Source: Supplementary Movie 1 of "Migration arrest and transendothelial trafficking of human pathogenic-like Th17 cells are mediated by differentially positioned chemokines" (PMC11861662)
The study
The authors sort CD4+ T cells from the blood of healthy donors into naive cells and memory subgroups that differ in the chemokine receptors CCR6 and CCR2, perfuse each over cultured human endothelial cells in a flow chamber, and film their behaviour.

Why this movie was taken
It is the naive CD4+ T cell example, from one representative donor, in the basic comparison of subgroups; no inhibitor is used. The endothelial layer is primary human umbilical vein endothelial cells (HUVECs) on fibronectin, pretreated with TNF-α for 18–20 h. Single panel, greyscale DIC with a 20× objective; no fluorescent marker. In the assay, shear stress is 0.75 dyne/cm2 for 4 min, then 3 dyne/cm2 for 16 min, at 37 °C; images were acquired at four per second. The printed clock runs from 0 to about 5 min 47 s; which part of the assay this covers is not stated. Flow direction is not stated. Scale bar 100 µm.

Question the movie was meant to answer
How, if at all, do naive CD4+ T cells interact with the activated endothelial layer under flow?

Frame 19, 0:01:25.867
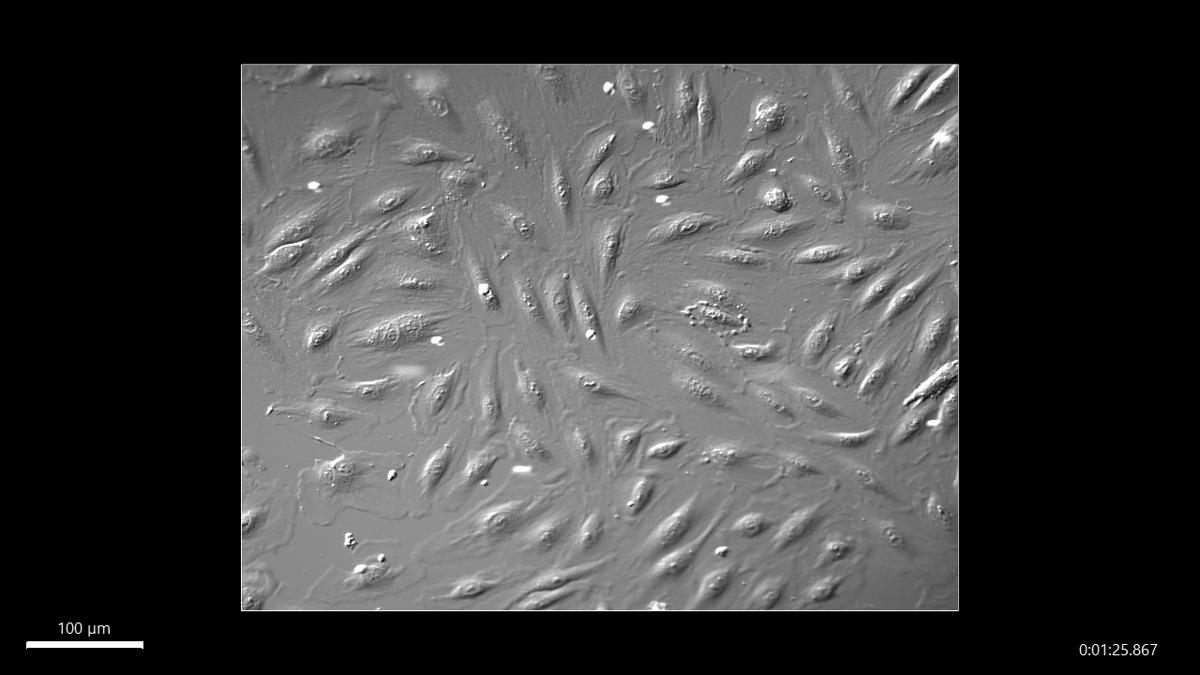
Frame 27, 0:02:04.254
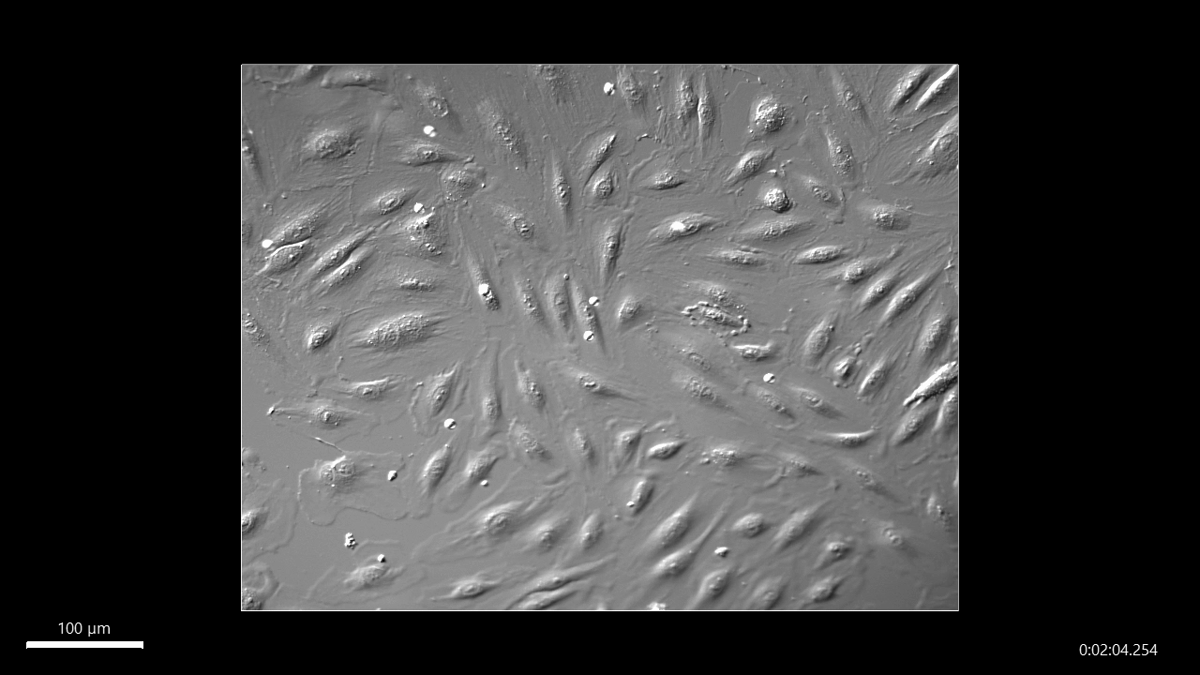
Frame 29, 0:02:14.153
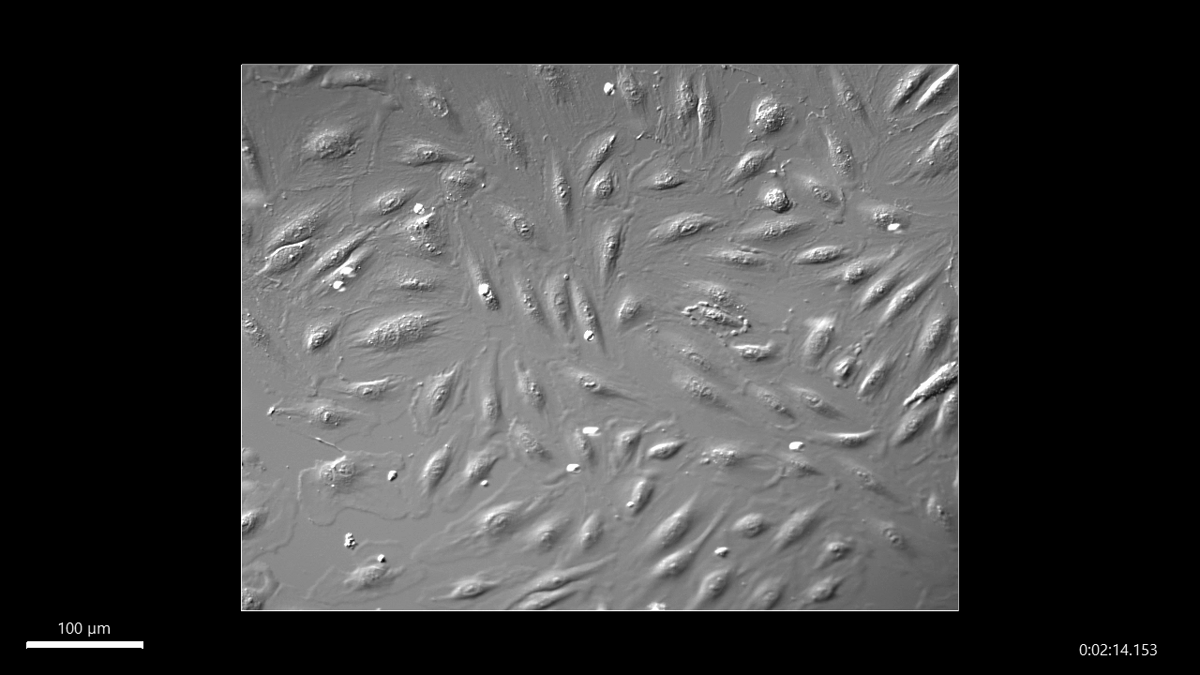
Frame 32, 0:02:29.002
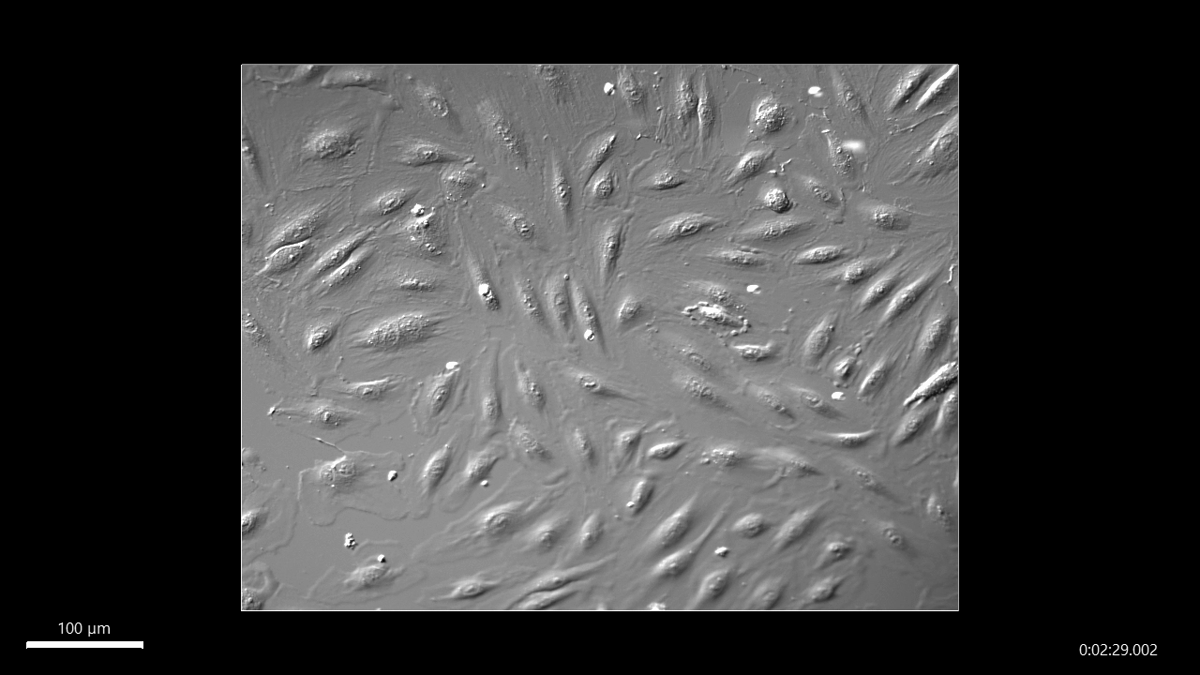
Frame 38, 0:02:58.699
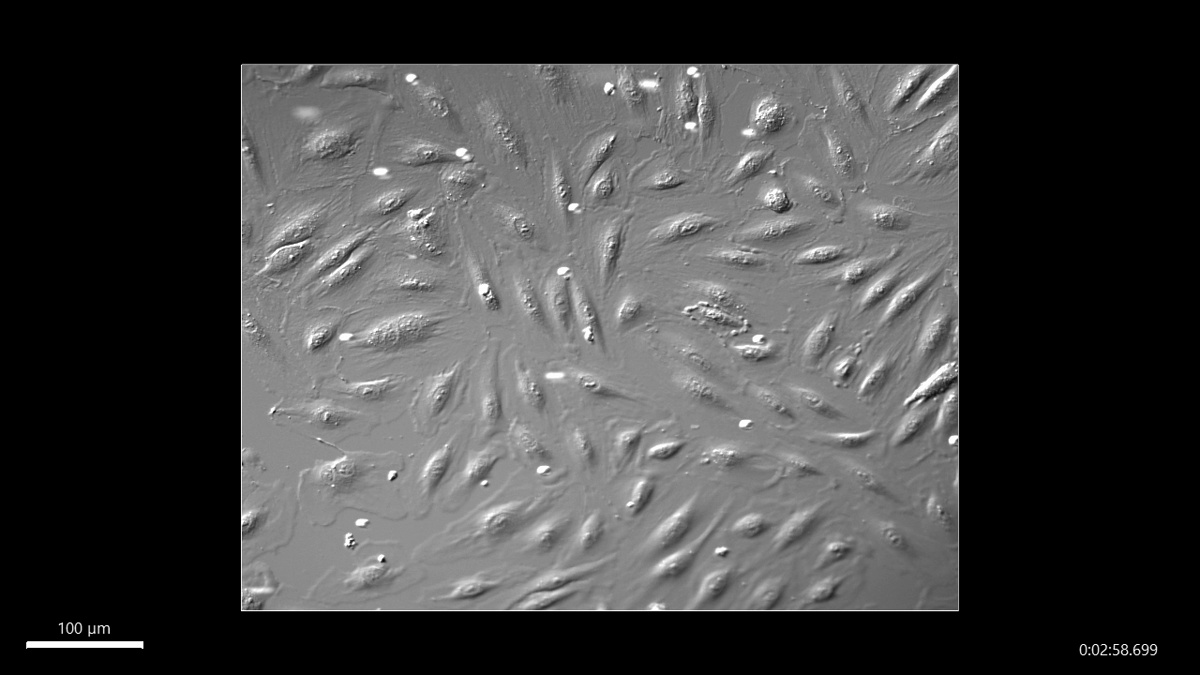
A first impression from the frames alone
Most near-wall naive T cells may be braked by transient bonds rather than drifting freely. Seen: from 1:25 to 3:58 most mobile T cells are only slightly longer than a round lymphocyte (about 12 µm), while blurred cells passing in the same period form clearly longer smears. At 4:02 the cells become thin, fairly well-focused streaks 60-100 µm long. The planned shear rise is fourfold, but travel per exposure rises far more than fourfold. Scaling the 4:02 streaks back fourfold predicts freely moving near-wall cells clearly longer than most of those seen. Inference: many naive cells were slowed by brief selectin or alpha4 integrin bonds that stronger flow abolished, so the naive failure would lie in converting tethers to arrest rather than in touching down. Caveat: the printed clock step also changes near 4 min, so exposure may have changed too, and real low-phase shear may have been below nominal or the 4:02 cells may be higher.

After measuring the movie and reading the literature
Compact naive T cells are not shown braked
In this one movie most near-surface naive T cells look compact at low flow and become long streaks after the flow rise, but they almost never reappear along their paths five seconds later, so it is not shown that sticky bonds were holding them back.

The deciding tests cannot be run here: no beads, no selectin or alpha4 blockade, no exposure time, and frames nearly 5 s apart. What follows is one naive movie from one donor, with four other movies for comparison.

The first reader saw correctly. At low flow 221 of 309 in-focus objects are under 12 µm long; compact cells measure about 10 x 7 µm, a second in-focus class of 31 about 21 x 7 µm, and blurred cells about 31 x 14 µm. Just after the step, 12 of 13 streaks are 59-103 µm. After subtracting a non-moving cell's bright lobe, travel per exposure rises 13-fold or more for a planned fourfold step. Background and light per cell show no sign of an exposure change, unless gain compensated.

The inference is the weak part. Cells held well below flow speed should still lie in the 620 µm field, in the same row, one frame later. Same-row pairs were 21 and 23 in the two directions, against 19.8 and 16.3 by chance. Synthetic braked cells, steady or stop-go with spells as short as 0.1 s, gave 52 or more when compact 85% of the time at up to 60 µm/s. That assumes a free speed near 200-240 µm/s, and the test goes blind above a mean of about 110 µm/s. A leftward surplus of about 2 SD could be a slow minority. The streak gap also appears in one memory-cell movie (Movie 2), so it is not peculiar to naive cells.

Several measurements do not favour my reading. Step streaks are as narrow as compact cells, so riding higher is not shown. The 31 intermediate streaks could be the true free class, as the first reader's scaling predicts. Similar streaks occur later in the high phase, so a brief pump overshoot alone fails. The loss of the dark DIC lobe, which I first read as motion smear, is poorly calibrated: half of the static cells in Movie 2 fail it, and that memory movie has fewer dark-lobed mobile cells than the naive one.

I therefore keep a narrow claim: in this movie it is not shown that most compact naive cells were braked, and braking of most of them to 60 µm/s or less is unlikely. Carriage near the wall, with a step that was not simply fourfold at equal height, is the likeliest account (about 60%); its cause is untested. Brief or mild bonds remain possible (about 20%). Figures 4 and 5 already show few naive cells rolling and almost none arresting, and naive CD8 cells did not adhere in a very similar assay (PMC5869018). Nothing new is established.

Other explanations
1. Brief bonds slow most naive cells (first reader), about 20%. For: speed gap of 13-fold or more against 4 planned, and an intermediate in-focus streak class (31 of 309). Against: no recurrence, and the same gap in a memory movie. Mild slowing to a mean above about 110 µm/s is not excluded.
2. Pump overshoot at the step as sole cause, about 10%. For: frame 51 is 2.7 s after 4:00. Against: later streaks of similar length.
3. Exposure change, about 5%. For: the clock step changes. Against: unchanged background and summed brightness, gain caveat.
4. Other or mixed, about 5%.
Steady slow rolling of most naive cells, at 60 µm/s or less, is rejected. A slow minority (59 of 301 by a poorly calibrated test) is compatible with every option.

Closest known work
PMC11861662 (source, opened in passages): same movie; naive cells roll less and hardly arrest; no velocities found. PMC5869018 (opened in passages; nearest other paper, very similar HUVEC assay at 0.75 then 5 dyn/cm2): naive CD8 T cells 'did not adhere', and rolling efficiency follows selectin ligands and FUT7, with naive cells at the low extreme; CD8 rather than CD4, no free-flow comparison in the passages read. PMC4474963 (opened in passages): simulated brief neutrophil selectin tethers, so brief tethering is a known kind of event. What is left as new: only the unproven possibility of brief, mild slowing of naive CD4 cells. Older T cell tethering studies are recalled leads and were not found.

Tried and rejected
Exposure change as cause (background and brightness unchanged, gain caveat). Flow tilt hiding recurrence: scan over +/-8 degrees, best real score 3.3 among many windows against 7.6 or more for a synthetic 10% persistence. Shuffled-frame null, which gave apparent excesses up to 3.8 SD at large displacements because it ignored rising cell density; replaced by an offset-row background. Dark DIC lobe as a slow-cell detector: tried, miscalibrated in Movies 2 and 9, no longer used as main evidence. Width as a height gauge: longer low-phase objects are blurrier, but compact cells and step streaks are both narrow, so heights stay unsettled.

